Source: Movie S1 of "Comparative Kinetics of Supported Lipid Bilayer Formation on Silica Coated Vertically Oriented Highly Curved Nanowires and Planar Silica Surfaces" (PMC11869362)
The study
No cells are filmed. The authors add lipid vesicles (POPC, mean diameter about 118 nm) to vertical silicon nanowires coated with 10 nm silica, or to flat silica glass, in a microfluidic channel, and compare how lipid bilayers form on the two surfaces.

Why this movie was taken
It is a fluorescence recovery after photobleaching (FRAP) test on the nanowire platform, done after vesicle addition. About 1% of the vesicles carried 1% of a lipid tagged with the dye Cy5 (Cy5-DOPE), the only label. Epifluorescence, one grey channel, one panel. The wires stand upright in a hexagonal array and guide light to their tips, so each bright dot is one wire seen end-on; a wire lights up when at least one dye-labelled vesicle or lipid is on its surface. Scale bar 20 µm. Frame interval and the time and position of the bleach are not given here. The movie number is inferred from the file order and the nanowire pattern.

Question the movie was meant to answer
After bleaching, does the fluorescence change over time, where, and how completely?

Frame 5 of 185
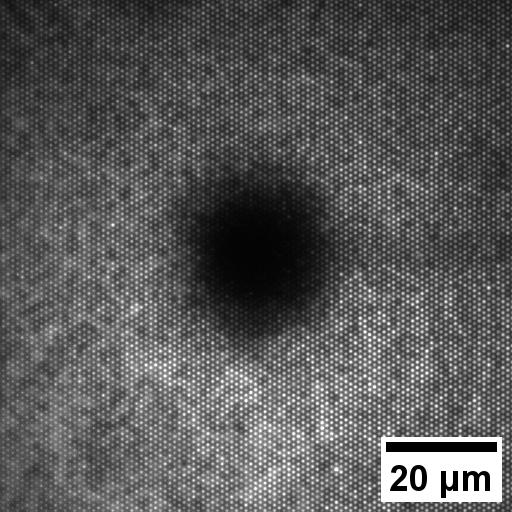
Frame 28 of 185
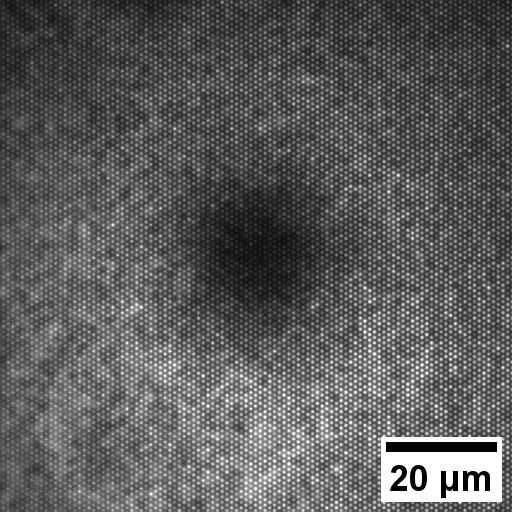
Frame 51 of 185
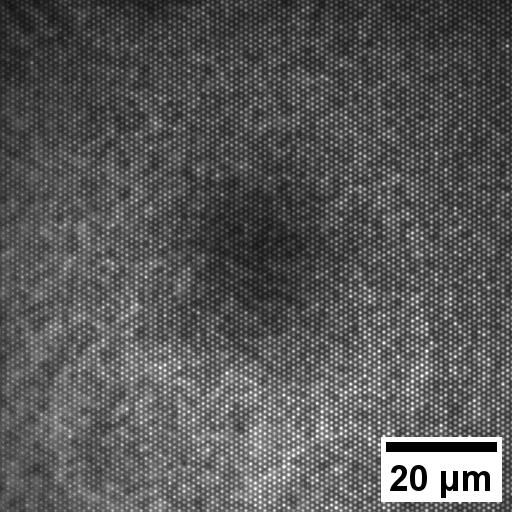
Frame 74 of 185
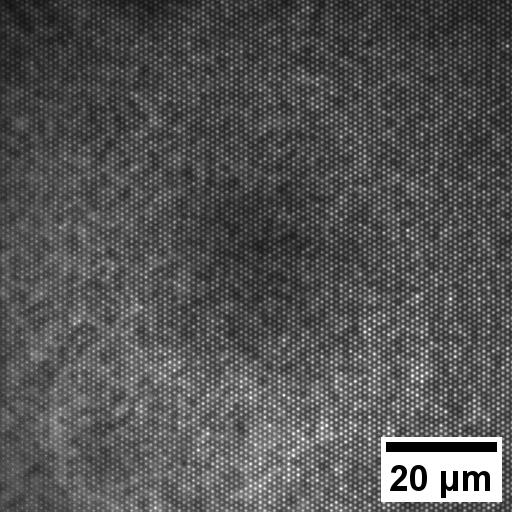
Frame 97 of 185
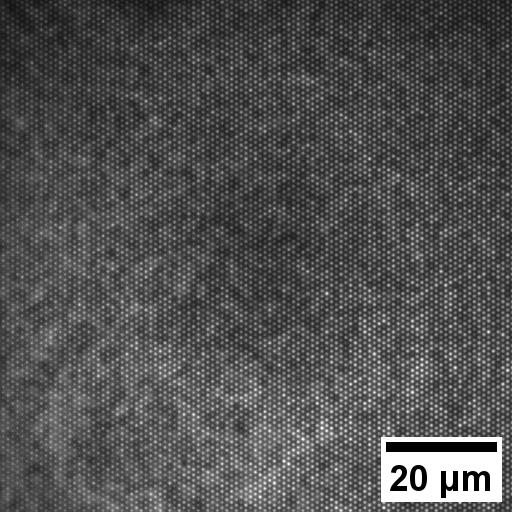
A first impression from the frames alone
The brightness pattern returns after the core's dye has been replaced. Seen: wires and small patches brighter before the bleach are again brighter after the core fell to about 3% and refilled, nearly as faithfully as in unbleached areas. The dye present at the end is mostly not the dye present at the start, so the pattern cannot be a record of which wires caught labelled vesicles. Inference: the bleach separates a fixed factor per wire (membrane area, wire length, light guiding) from dye loading, so the refilled image could serve as a calibration map. If the factor is membrane area, it would measure local bilayer coverage. This matters for reading wire brightness as vesicle counts in the same platform.

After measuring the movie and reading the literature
Nanowire brightness pattern returns with fresh dye
In one bleached spot (242 wires), the wires regained most of their earlier relative brightness after fresh dye flowed in through the lipid membrane, so in this finished membrane the differences between wires are not a record of which wires first caught labelled vesicles; what makes wires differ is not settled.

The reader noticed that the pattern of brighter and dimmer wires returns after the bleached patch refills. In this movie that is real: one bleached spot, 242 usable wires. At frame 5 the wire signal in the core was about 1% or less of its earlier value and resembled the earlier pattern little. Over about 60 frames the pattern rebuilt as dye diffused in, and late brightness correlated with pre-bleach brightness at r = 0.86, or 0.92-0.95 once noise is allowed for, close to unbleached wires. Wire maps shifted by lattice steps gave about zero; sampling artefacts and smooth illumination do not explain it, though static speckle finer than the wire spacing is not excluded.

Repeats are mixed. Movie S3 shows the same wires during bilayer formation. Its finished bilayer has the same map (r = 0.86), whereas vesicle-stage brightness matches it poorly (0.03-0.12). So in this sample the finished pattern is not a record of which wires caught labelled vesicles, as expected of a fluid bilayer. The only independent bleach test, S5, with sparser dye, gave r = 0.17 in the core and 0.33 far away, about 0.5 in both after noise correction: the same direction, but not full fidelity.

The cause is untested. Electron microscopy of the same wires or a soluble dye would be needed. The 16% spread resembles the 14% spread in wire area in the supplement, but that cannot separate membrane area from light guiding. Fluctuation scaling gave an exponent near 1.5 in S1 and S5, between the simulated 0.92 for dye number and 2.08 for brightness per dye. I read this as a mixture, at about even odds: simpler signals gave 0.98 and 2.4, the smooth-field control gave 1.62 rather than 2, and the S1 core gave 1.95. Vesicle landing steps support some gain difference; the capture-rate part was unresolved. That the map measures bilayer coverage is not established.

Nor is it a good calibration for vesicle counts here: vesicle-stage brightness followed the factor with slope 0.50 early and 0.08 shortly before the bilayer formed, against 0.80 after. Chance capture and bleaching probably dominate (inference).

The source plots averaged recovery only (Fig. S2); I found no per-wire comparison in the text, Figs 2 and 4 or supplement text; other figures were not opened. The nearest paper opened, PMC12322720, discusses growth defects and axial position. Overall this is a solid, largely expected result with an unresolved cause.

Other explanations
Residual unbleached dye or immobile vesicles: wire signal at frame 5 about 1% or less and pattern correlation low. 2%.
Sampling or drift artefact: against it phase regression, synthetic lattice, shifted maps. 2%.
Fixed illumination: smooth profile was removed and neighbours are uncorrelated, which speaks against speckle wider than 1 um; finer static speckle, uncorrelated between wires, is NOT excluded, and planar S2 shows fixed interference rings. I did not compare S1 and S5 in camera coordinates. About 10% at single-wire scale; likely for broad bright areas, possible for small patches (autocorrelation 0.06 at 8-12 px).
Pure membrane area or coverage (reader's suggestion): about 15%; the exponent of 1.5 and larger landing steps on bright wires speak against it, 0.98 from the simpler signal speaks for it.
Pure light guiding: about 25%; not excluded, since the smooth-field control itself fell below 2. The weak vesicle-stage slope speaks against a common gain unless bleaching evens it out.
Incomplete bilayer on some wires: cannot tell.

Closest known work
Nearest, PMC12322720 (opened, passages): similar lightguiding wires at 1 um pitch, digital counting; says wires dark at saturation are growth defects and that signal varies with axial position of the molecule. Differs: no mobile bilayer, no bleach-and-refill, no per-wire factor in the passages read.
PMC10934797 (opened, passages): individual-wire traces; attributes differences to possible coverage variation, residues and tilt; no separation from a fixed factor.
PMC11869362 (source, opened in passages with supplement): same movies, averages and example traces.
PMC9315950, PMC7829981: openings only. Verardo 2018 and the 2023 excitation-enhancement paper were seen only as citations, not read.
Left as new: showing on 242 wires that the per-wire pattern returns with replaced dye, and that it barely matches the vesicle-stage brightness of the same wires. That wires differ by geometry and optics is expected.

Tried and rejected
Peak-minus-trough exponent 0.98 and raw-peak 2.4: set aside because background handling compresses or dilutes the factor; these simple measures were not calibrated by simulation, so they remain counter-evidence. First S5 exponent with independent bins 0.82: attenuated by noisy bins; covariance against mean in the same bins gives 1.5-1.6. First landing count (1.9 to 4.1 events per wire, Spearman 0.39 with the factor) used a fixed threshold without deconvolution; after deconvolution the rise was 1.2- to 2.2-fold and the fitted capture exponent was unresolved. In a check a one-frame flash (frame 333) was mistaken for bilayer onset; true onset about frames 426-437.

